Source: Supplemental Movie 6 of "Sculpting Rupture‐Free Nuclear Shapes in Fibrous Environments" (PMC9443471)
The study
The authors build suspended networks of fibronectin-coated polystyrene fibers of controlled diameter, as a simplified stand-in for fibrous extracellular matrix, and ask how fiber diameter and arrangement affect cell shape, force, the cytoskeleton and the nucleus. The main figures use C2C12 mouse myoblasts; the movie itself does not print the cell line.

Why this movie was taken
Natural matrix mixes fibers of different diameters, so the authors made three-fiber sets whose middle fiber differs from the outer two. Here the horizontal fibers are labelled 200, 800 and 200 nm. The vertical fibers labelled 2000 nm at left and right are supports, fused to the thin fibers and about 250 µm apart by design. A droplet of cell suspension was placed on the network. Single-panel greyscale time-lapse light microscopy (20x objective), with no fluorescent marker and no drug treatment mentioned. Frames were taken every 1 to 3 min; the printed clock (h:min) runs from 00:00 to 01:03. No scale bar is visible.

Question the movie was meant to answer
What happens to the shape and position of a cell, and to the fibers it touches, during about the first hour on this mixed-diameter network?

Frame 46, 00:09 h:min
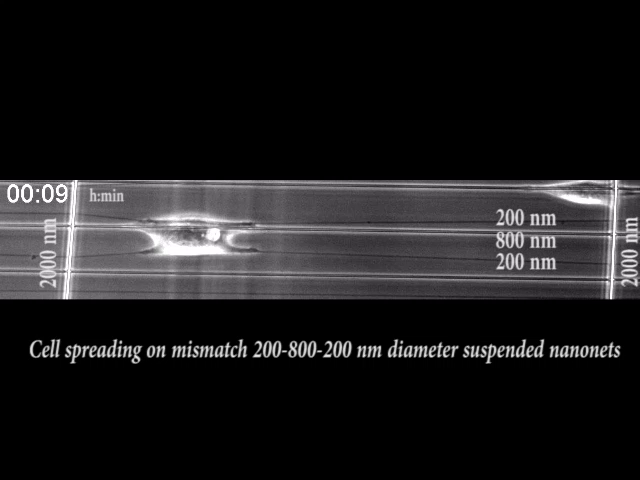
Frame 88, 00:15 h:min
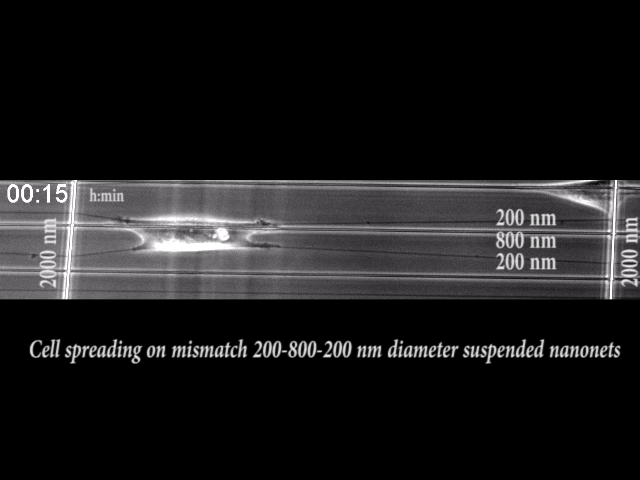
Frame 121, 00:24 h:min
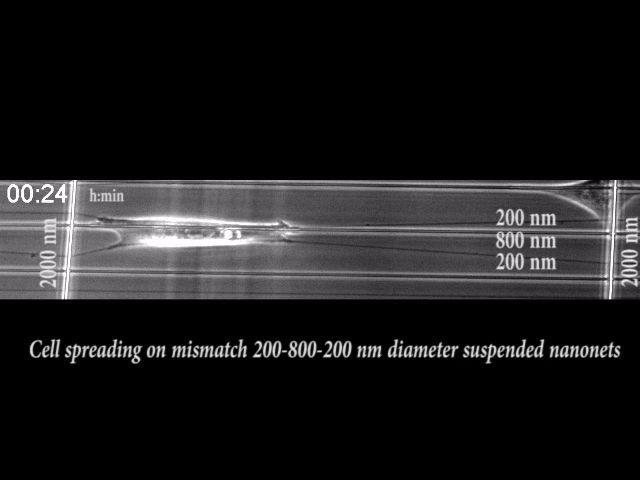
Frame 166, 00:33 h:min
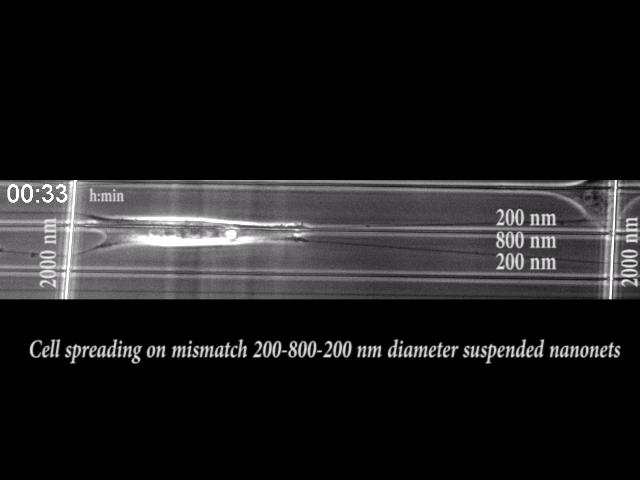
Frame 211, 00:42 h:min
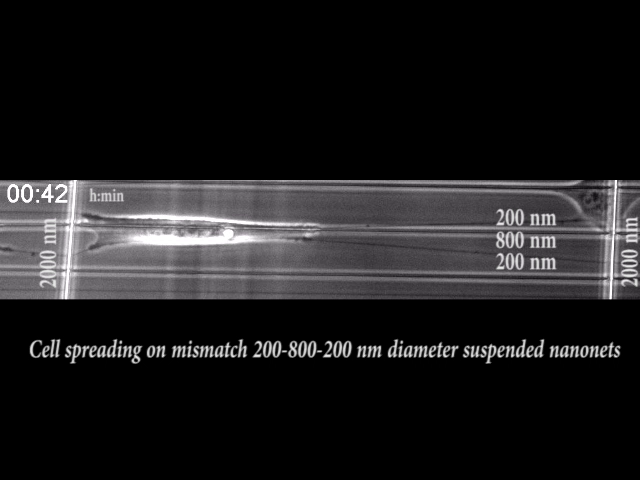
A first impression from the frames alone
One end zips its gap shut while the other keeps an open tensioned arc. Seen: both ends have similar concave arcs at 00:09. The far arc shrinks to bright spots by 00:18 and a notch by 00:24, after which that end is a narrow tip. The near arc persists and travels until it meets the support. Inference: near the support the strands are held apart by their anchorage, while toward mid-span they can be pulled together until lamella fills the gap. A cell placed off-centre could thus acquire a front-like and a rear-like end from fiber mechanics alone. Intrinsic polarity is the alternative.

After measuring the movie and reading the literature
Cells end wider near fiber anchors, narrower mid-span
In five of seven cells sitting off-centre on suspended fibers, the end nearer the anchor stayed wider than the other end, probably because a fiber cannot be pulled in where it is fixed; nothing here shows that this gives the cell a front and a rear.

First, what could not be tested: whether the anchor causes the unequal ends would need many cells at known landing positions, or a moved anchor or blocked contraction; whether it sets a front and a rear would need hours of migration. Neither exists here.

One cell landed about a quarter of the way along three suspended fibers and spread for an hour. The first reader saw the far edge 'zip shut' while the edge near the support stayed open. The zipping is not there: a bright front persists and moves outward at both ends, and arc depth shrinks at the near end too. The far arc is squeezed into a gap of about 4.5 µm beside the thick fiber's halo.

The inequality of the ends is there. The gap to the lower thin strand starts at 29.4 px on both sides and is 23.9 near and 14.8 far at 18 min, 22.8 and 11.9 at 30 min. At 9 min the difference is within error.

In the other movies I chose cells by position only. Counting the main cell, 5 of 7 cells off-centre by more than 100 px are wider at the end nearer the support. Two of 7 are not (upper cell of Movie 4; Movie 2), and 0 of 2 central cells in Movie 3 differ, one leaning slightly the other way. The Movie 4 lower cell passes only just. These are five fiber sets, mostly one cell each, so this is a tendency, not a rule. No other movie shows an arc squeezed to a spot.

The likely reason is mechanical. Fibers are fused to the supports; the near strand is a straight ramp from a fixed point, and a taut string is about 4.6 times softer at the far tip. This is inference. A string estimate of the pull at each end allows equal pull but does not show it: only 30 min in the main cell is distinguishable, with the near end pulling more, and the other cells are uninformative on this. A stronger far-end pull, or intrinsic polarity, is therefore not excluded.

The source text calls these triplet cells symmetric, but its only 200-800-200 top view, Fig. 4c[ii], shows one wide, splayed end and one narrow end, with the supports out of view; I first misjudged that figure. The paper does not compare ends or plot distance to support, though its fixed-fixed beam model implies a position effect. What is left as new is small: the link between support distance and the wider end. It is useful mainly as a caution about landing position in this assay. A front and a rear are unsupported: in this one cell both ends advance.

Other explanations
1) Intrinsic polarity or a stronger far-end pull (about 15% as main cause). For: the pull ratio at 18 min (0.82) allows it; 2 of 7 off-centre cells do not follow the support. Against: at 30 min the near pull is, if anything, larger (1.79 [1.09, 2.59]); 5 of 7 follow the support. Not excluded.
2) Pre-existing fiber convergence (under 3% for the main cell: gaps 29.4/29.4 at 0 min).
3) Imaging: the arc in a 4.5 µm gap beside the 800 nm halo looks like a spot (about 85% as the reason for the 'zip shut' look; does not explain the gap). For: front persists to 63 min. No fluorescence to confirm.
4) Support as an extra adhesive surface: widens the near end after about 50 min; cannot explain 18-30 min, before the arc reaches it.
5) Drift or focus: early vertical drift of about 3-4 px, but gaps are same-frame differences.

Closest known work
PMC9443471 (source; opened) is nearest: same movie, arcs, inward deflection, fixed-fixed beams with two polar loads, and an unequal-ended cell in Fig. 4c[ii]. Left as new: relating which end is wider to distance from the support (5 of 7 cells), which it does not plot. PMC7374753 (perpendicular lateral protrusions, same platform; opened, passages): gaps between twines filled by a sheet and fibers pulled in; no comparison of cell ends by distance to support in those passages. PMC12557527 (single-fiber traction forces; opened, passages): deflection from the line between anchors; no end-shape asymmetry in those passages. PMC10189307 and PMC5809563: search result only, not opened. Elastic-arc models of cell contours: recalled, not retrieved.

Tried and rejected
My first draft said '4 of 4 clearly asymmetric cells' follow the support: that picked cells by outcome; replaced by 4 of 6 (5 of 7 with the main cell) chosen by position only. It also gave near/far pull as 0.26/0.11 without an error; intervals are now in a check, and the single-fit values of a check for Movie 3 c2 (0.162/0.071) are not reliable because the tip is 13 px from the support. Other failures: threshold apex finder, unseeded ridge search, Movie 3 c1 left trace at frame 157 and Movie 5 right trace at rest (mistracks). Movie 7 (800-200-800) was not opened: all five allowed movies were used.

